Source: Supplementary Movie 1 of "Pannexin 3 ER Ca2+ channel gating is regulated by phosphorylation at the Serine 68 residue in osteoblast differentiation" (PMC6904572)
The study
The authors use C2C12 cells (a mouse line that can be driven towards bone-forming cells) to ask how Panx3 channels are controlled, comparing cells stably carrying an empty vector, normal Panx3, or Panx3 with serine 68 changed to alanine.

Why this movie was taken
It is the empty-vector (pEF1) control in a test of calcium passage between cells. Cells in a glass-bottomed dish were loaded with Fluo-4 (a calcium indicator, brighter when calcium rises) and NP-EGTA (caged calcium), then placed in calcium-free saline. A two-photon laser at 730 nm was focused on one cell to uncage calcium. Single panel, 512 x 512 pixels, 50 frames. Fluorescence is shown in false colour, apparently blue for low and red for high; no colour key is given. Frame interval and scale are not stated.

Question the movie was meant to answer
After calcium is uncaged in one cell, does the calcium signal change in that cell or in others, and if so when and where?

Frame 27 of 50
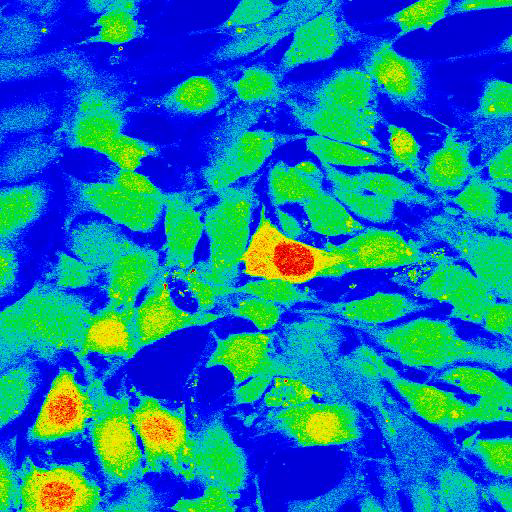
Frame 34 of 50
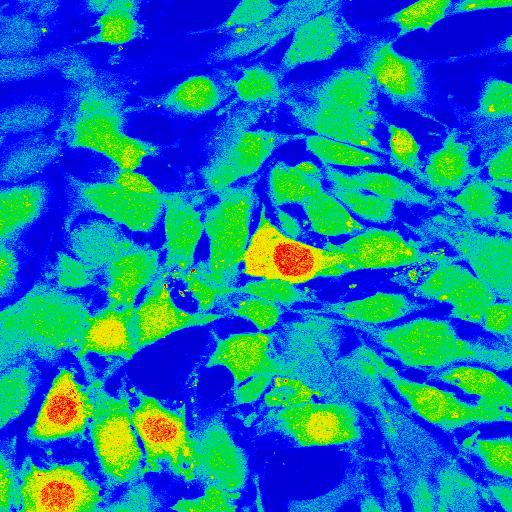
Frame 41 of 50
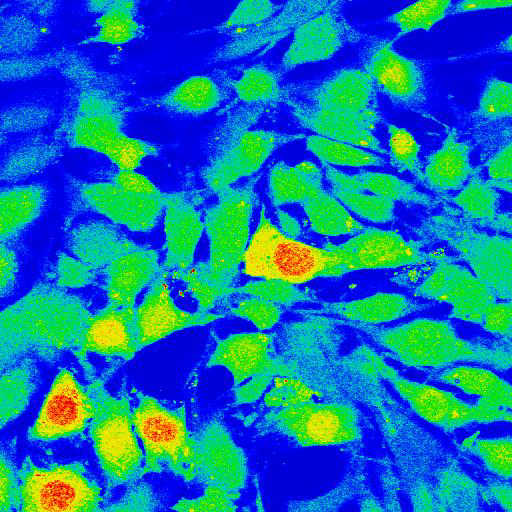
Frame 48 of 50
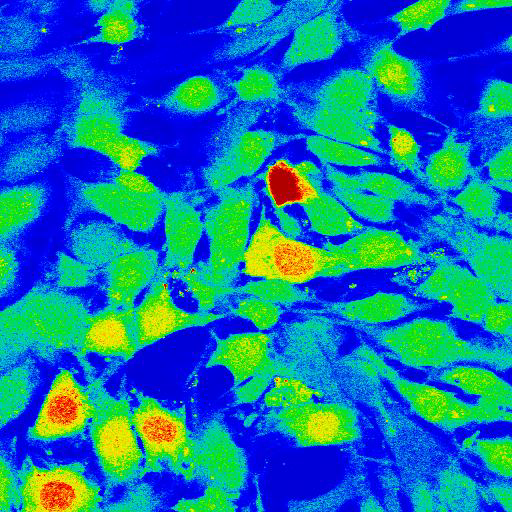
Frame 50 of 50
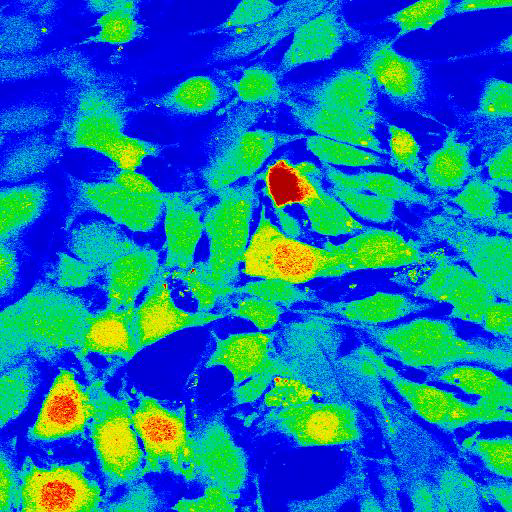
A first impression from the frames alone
A second, non-adjacent cell surges to saturation about 40 frames after the first rise, and the cell between stays quiet. Seen: this cell is at rest through frame 45, with no visible ramp in frames 43-45. By frame 47 most of its body is saturated, and it is still saturated at frame 50. My earlier notes place the onset at frame 46, at the tip nearest the first target. The small cell between the two does not rise, and the first target's own calcium is low and falling. Established: calcium and IP3 passing cell to cell, or diffusing ATP, usually act soon after the trigger and favour the nearest cells. Inference: either the operator gave a second pulse (onsets at frames 6 and 46 are 40 frames apart, which could be a programmed interval), or this cell released its own stores in an abrupt, all-or-none way. If no pulse was given, this would be a long-delayed, cell-skipping response in cells without added Panx3, and would matter for how this control is read.

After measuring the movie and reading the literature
A second cell fires late, cause unknown
In one control movie, 40 frames after calcium was released by laser in one cell, a single other cell nearby suddenly filled with calcium from one corner, and the movie cannot show whether it was hit by an unreported second laser pulse or fired by itself.

The cause of this event is untested: the laser log, unstimulated control sheets and repeat pulses that would settle it are not available. What is seen is one event, in one cell, in one of three uncaging movies.

The event itself is clear. In the empty-vector control the first target jumps at frame 6 and then declines. A second cell, just beyond the target's thin process, drifts slowly down until frame 45. At frame 46 only its lower-left tip brightens (29 to 70 on a 0-100 colour index). By frame 47 most of the body is near saturation, and it stays there to frame 50. Noise is about one unit or less. The small cell between does not rise with it, although its contact with the bright cell lifts slightly afterwards. Spike and gap show no earlier signal. Drift, row artefacts and repeated frames were excluded.

Ordinary spread from the first target is unlikely. No neighbour clearly rose just after the first pulse, whereas in Movie 2 the same kind of pulse sent a wave through the sheet within a few frames.

Two readings remain, close to even. The first is a second pulse that the paper does not mention (about 50%). The spacing is exactly 40 frames, the cell reaches the ceiling, and it alone responds. Against this, three of three known pulses lit 78-98% of the target's area to at least half of its later rise in the first frame, while here it was 7%. Neither companion repeats at frame 46, and the first target does not rise again.

The second is release by the cell itself (about 42%). I first favoured this because of the local start. I then measured cells in the companions that rose without being targeted: none of seven started as locally as this one (offset 0.02-0.27 cell radii against 0.53). The local start therefore supports neither reading. No spontaneous surge was found elsewhere in this movie or late in the companions.

The source paper's text, legends and supplement speak of illumination in a single cell. Figure 5C does not number this cell, shows images at 0 and 15 s, and ends its traces at about 38 s, which by my rough timing falls before the surge. The nearest known result is in GH3 cells, where laser stimulation was followed by firing in cells that need not touch, with the same warning about spontaneous firing (PMC2324058). What is left is modest: the last five frames of this control hold an unexplained event, and should not be read as cell-to-cell passage or as its absence.

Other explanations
1. Autonomous all-or-none release by T2, spontaneous or a late after-effect: about 42%. For: local start followed by a sweep in about one frame; calcium-free bath; a non-lasered cell in Movie 2 can reach near-saturation, 60, 93, 98 over three frames. Against: the local start is not typical of cells that rise without direct laser either: in 7 usable neighbours of Movies 2 and 3 the first-frame offset was 0.02-0.27 cell radii, against 0.53 for T2 (0 of 7 as local; an eighth was dropped for poor segmentation). No spontaneous surge was found elsewhere in this movie or late in the companions. The 40-frame spacing would be coincidence.
2. Calcium or IP3 passed from T1 through spike or small cell: about 3%. No ramp or relay seen; a thin out-of-plane contact is not excluded.
3. ATP diffusing from T1: about 3%. No neighbour clearly rose in frames 7-10, apart from a creep from 30 to 33 in the left neighbour.
4. Display, focus or splicing fault: about 2%.

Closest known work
Nearest: PMC2324058 (passages opened): a femtosecond laser on one GH3 cell set off oscillations in other cells that need not touch it, with a warning that GH3 cells also fire spontaneously. Same: possible laser-linked firing without contact, confounded with spontaneous firing. Different: cell type, oscillations, no caged calcium. Left as new: only one late event in an empty-vector C2C12 sheet, with no cause shown.
PMC6904572 (source, passages and Fig. 5 opened): same recording, T2 not mentioned.
PMC7771078 (passages opened): single-cell laser ablation gives radial waves falling with distance; here one isolated cell rises.
PMC5640625 (abstract and passages opened): astrocyte waves, gap junction nearby and ATP farther away; population spread, not one cell.
PMC2835761 (passages opened): fluo-4 AM evoked spikes in 14% (17 of 118) of cameleon-expressing SCN cells; a lead for a dye-linked surge, different cells.
PMC8533133 and PMC5397732 (search openings only): spontaneous oscillations in stem cells.
No paper on such a surge in C2C12 sheets was found in ten searches' worth of effort (nine used). The group's earlier Panx3 channel paper was not found.

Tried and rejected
Drift, row artefacts, repeated frames (none). Scan cut as the cause of the half-lit frame 46 (rejected: graded along x). Dark laser mark as a test for a pulse: seen by eye in 2 of 2 companions, not recognised in T1, and the automatic hole search mostly returned cell edges, so uninformative. Pause test from T1's decay: residuals 0.2-1.2 units, too weak to exclude a pause. First-frame spread as a discriminator: T2 differs from 3 of 3 pulses and from 7 of 7 neighbours, so it does not choose; this made me lower the autonomous reading, which I had first put ahead. The Movie 3 target region in that test included adjoining cell area. First T1 regions had x and y swapped and were redone. The a check event list was truncated for the companions and late frames were rerun.

